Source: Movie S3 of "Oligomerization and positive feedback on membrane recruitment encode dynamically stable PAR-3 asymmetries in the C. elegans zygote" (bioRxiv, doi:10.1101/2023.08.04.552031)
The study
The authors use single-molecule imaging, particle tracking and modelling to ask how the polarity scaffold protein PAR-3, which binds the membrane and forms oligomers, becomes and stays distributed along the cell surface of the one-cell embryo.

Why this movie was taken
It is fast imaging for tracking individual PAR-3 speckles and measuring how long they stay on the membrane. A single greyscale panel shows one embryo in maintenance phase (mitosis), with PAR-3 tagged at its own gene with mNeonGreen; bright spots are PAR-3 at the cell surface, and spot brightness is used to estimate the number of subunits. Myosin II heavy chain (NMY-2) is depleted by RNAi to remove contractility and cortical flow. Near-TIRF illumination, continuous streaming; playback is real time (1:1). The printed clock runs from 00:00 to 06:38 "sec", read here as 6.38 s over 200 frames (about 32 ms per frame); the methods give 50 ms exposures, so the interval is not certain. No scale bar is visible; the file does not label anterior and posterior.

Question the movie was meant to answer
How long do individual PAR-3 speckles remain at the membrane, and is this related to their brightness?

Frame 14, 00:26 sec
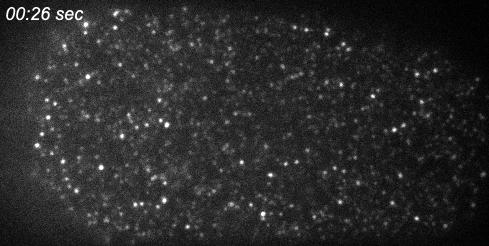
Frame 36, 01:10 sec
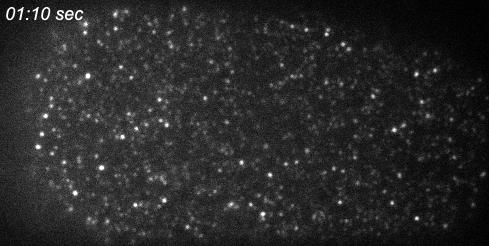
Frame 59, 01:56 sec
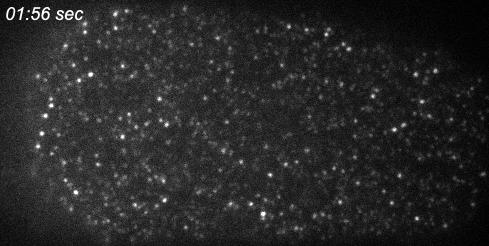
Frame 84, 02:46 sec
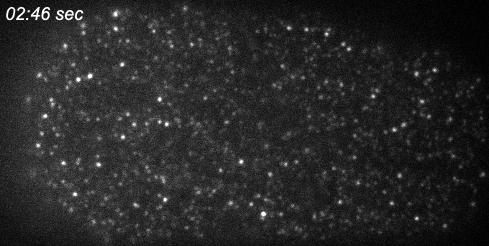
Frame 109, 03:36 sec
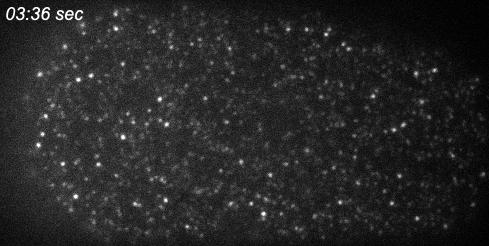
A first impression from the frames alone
A dim PAR-3 speckle seems to hold one site for nearly the whole recording. Frames: a dim speckle is seen by about frame 14 and found again at nearly the same place in most sampled frames to frame 200. It flickers, is missing or uncertain in a few (around 40–52 and 143), and is briefly as bright as its neighbour near frame 97. Inference: if attachment depends mainly on oligomer size, a dim speckle should let go early. This could be a small oligomer held by a cortical partner, a larger oligomer mostly dark or bleached, or a preferred site that is repeatedly reoccupied. The last would be place memory rather than particle lifetime, and a tracker with gap closing would merge the visits into one long track.

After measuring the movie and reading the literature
"Dim" long-lived PAR-3 spot is an ordinary oligomer
A protein spot that looked dim only beside a much brighter neighbour is probably about five or six molecules, is present in all 200 frames, and stays put as 22 of 42 spots of similar brightness do, which broadly fits the size-dependent release already plotted in the paper.

In the worm zygote, PAR-3 sits on the membrane as oligomers, and the paper argues that bigger ones hold on longer. The reader saw a 'dim' speckle that kept its site with dropouts, and wondered about anchoring or place memory.

First, what could not be settled. Field-wide place memory in this movie is untested in practice: my strict test finds 5 of 23 landings on old sites (ratio 0.78, interval 0.28-1.31), and 60 injected revisit sites raise the ratio only to 1.92 (0.99-3.73). S4 has better power: no excess in 249 landings (0.94), where 60 injected sites would show but 30 would not. Actin loss and non-oligomerizing mutants cannot be tested here.

The speckle itself is clear. At (96,156) it is tracked in 200 of 200 frames without gap closing, and wanders about half a pixel. Two premises fail. It is never missing: 0 of 200 frames fall to the empty-membrane level, and frames 40-52 and 143 are well above threshold. And it is not dim: it outshines 85% of frame-1 speckles. Using new arrivals as monomers, supported by Fig S2A, it starts near five units; different arrival cutoffs give 4.9-5.4, and the harshest standard 3.2-3.5. It looks dim beside a much brighter, display-saturating neighbour (inference).

Staying is common at that size: 22 of 42 speckles of 4.5-6.5 units last the whole movie, against 5 of 202 monomer-like ones. Fig 3K plots the same trend from this experiment, with release near zero at five to seven subunits, and Fig 3J shows near-stationary tracks. PAR-3 clusters were also reported as very slow elsewhere (PMC10238861).

Some measurements cut the other way. Twenty of the 42 peers were not followed to the end, more than near-zero release predicts; bleaching, shrinkage and tracking loss were not separated. The GFP version in Fig S2B also releases faster. The speckle brightened 1.45-fold while peers typically dimmed (top 8%); subunit gain and approach to the coverslip were not distinguished. Naive counting gives a large return excess, but only 16 of 597 gaps were clearly empty. And 24 of 180 two-unit spots also lasted, for several possible reasons.

What is seen is one persistent, mid-brightness speckle; cause and exact subunit count are inferred. About 0.1 remains that another pair was meant. Nothing new remains beyond the source paper.

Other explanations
1. Preferred site repeatedly reoccupied. At this site: 0 vacant frames of 200, so excluded apart from instantaneous replacement (0.02). Across the field: not settled in S3. For: naive return counts exceed shifted controls 2.5-15-fold in S3. Against: of 597 naive returns only 16 had a gap with no local peak; a peak was present in a median 0.69 of gap frames against 0.46 at controls, which fits spots that never left or crowding. With a required empty 20-frame gap: S3 5 of 23 (ratio 0.78, CI 0.28-1.31; rerun 6 of 23, 1.20, 0.51-2.66); S4 70 of 249 (0.94, 0.77-1.13); S5 control 54 of 207 (1.17, 0.90-1.45); S5 par-1 46 of 183 (1.24, 0.94-1.58). Power: with 60 injected revisit sites S3 gives only 1.92 (0.99-3.73), not clearly separable; S4 detects 60 (1.44, 1.22-1.69) but misses 30 (1.05, 0.87-1.26). So strong memory is disfavoured in S4, weak memory is open everywhere.
2. Small oligomer held by a partner: needs a small spot; 3-6 units by every standard tried. 0.03.
3. Larger oligomer partly dark or bleached: some dark subunits possible; not needed. 0.03 as the required cause.
4. Different speckles crossing: chance relink 0.06 per block over 39 blocks. <0.01.
5. Hot pixel or fixed pattern: it moves 1-2 px with normal width. <0.01.
6. Another pair was meant: (41,155) and (76,51) are about 1-3 units, wander several px and fit the frame-97 clue less well. About 0.1; their gap-closed tracks may join different molecules.

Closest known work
Nearest: the source paper, PMC11383301 (read through its DOI, with figures). Same experiment; it reports that oligomers above 3 subunits rarely release and move little. What is left as new: nothing beyond one worked example.
PMC10238861 (opened): tracked PAR-3 clusters in C. elegans zygotes diffuse very slowly at all brightnesses, and long-lived sub-populations are noted. Differs: establishment phase, with flow.
PMC5563072 (opened): CR1-driven PAR-3 clustering promotes membrane association and transport; no single-site lifetimes.
PMC5583741 (search result only): review of Par-3 clustering.
Chang and Dickinson 2022 (cited, not opened): size threshold for PAR-3 diffusion; a lead only.

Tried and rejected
Drift, splices, bleaching: smooth frame differences, drift <=0.35 px, mean dimming about 18%. Shared focus change with the neighbour: correlation of 10-frame means 0.17. Naive return statistic: large excess, not usable because only 16 of 597 gaps were clearly empty. Strict S3 tests at longer windows: 12, 5, 9 and 2 landings with ratios 0.85, 2.44 (0.63-10), 0 and 0, too few to use; the first injection control, 2.87 (1.46-6.74) against 0.85 (0.00-3.92), overlaps its baseline. Gap-closed full-length tracks of dim spots (49 starting under 2.5 units) fall to 29 of 382 starting at 0.5-2.5 units under a leashed test without gaps. mNeonGreen blinking search: nothing specific found, and blinking was not measured here.

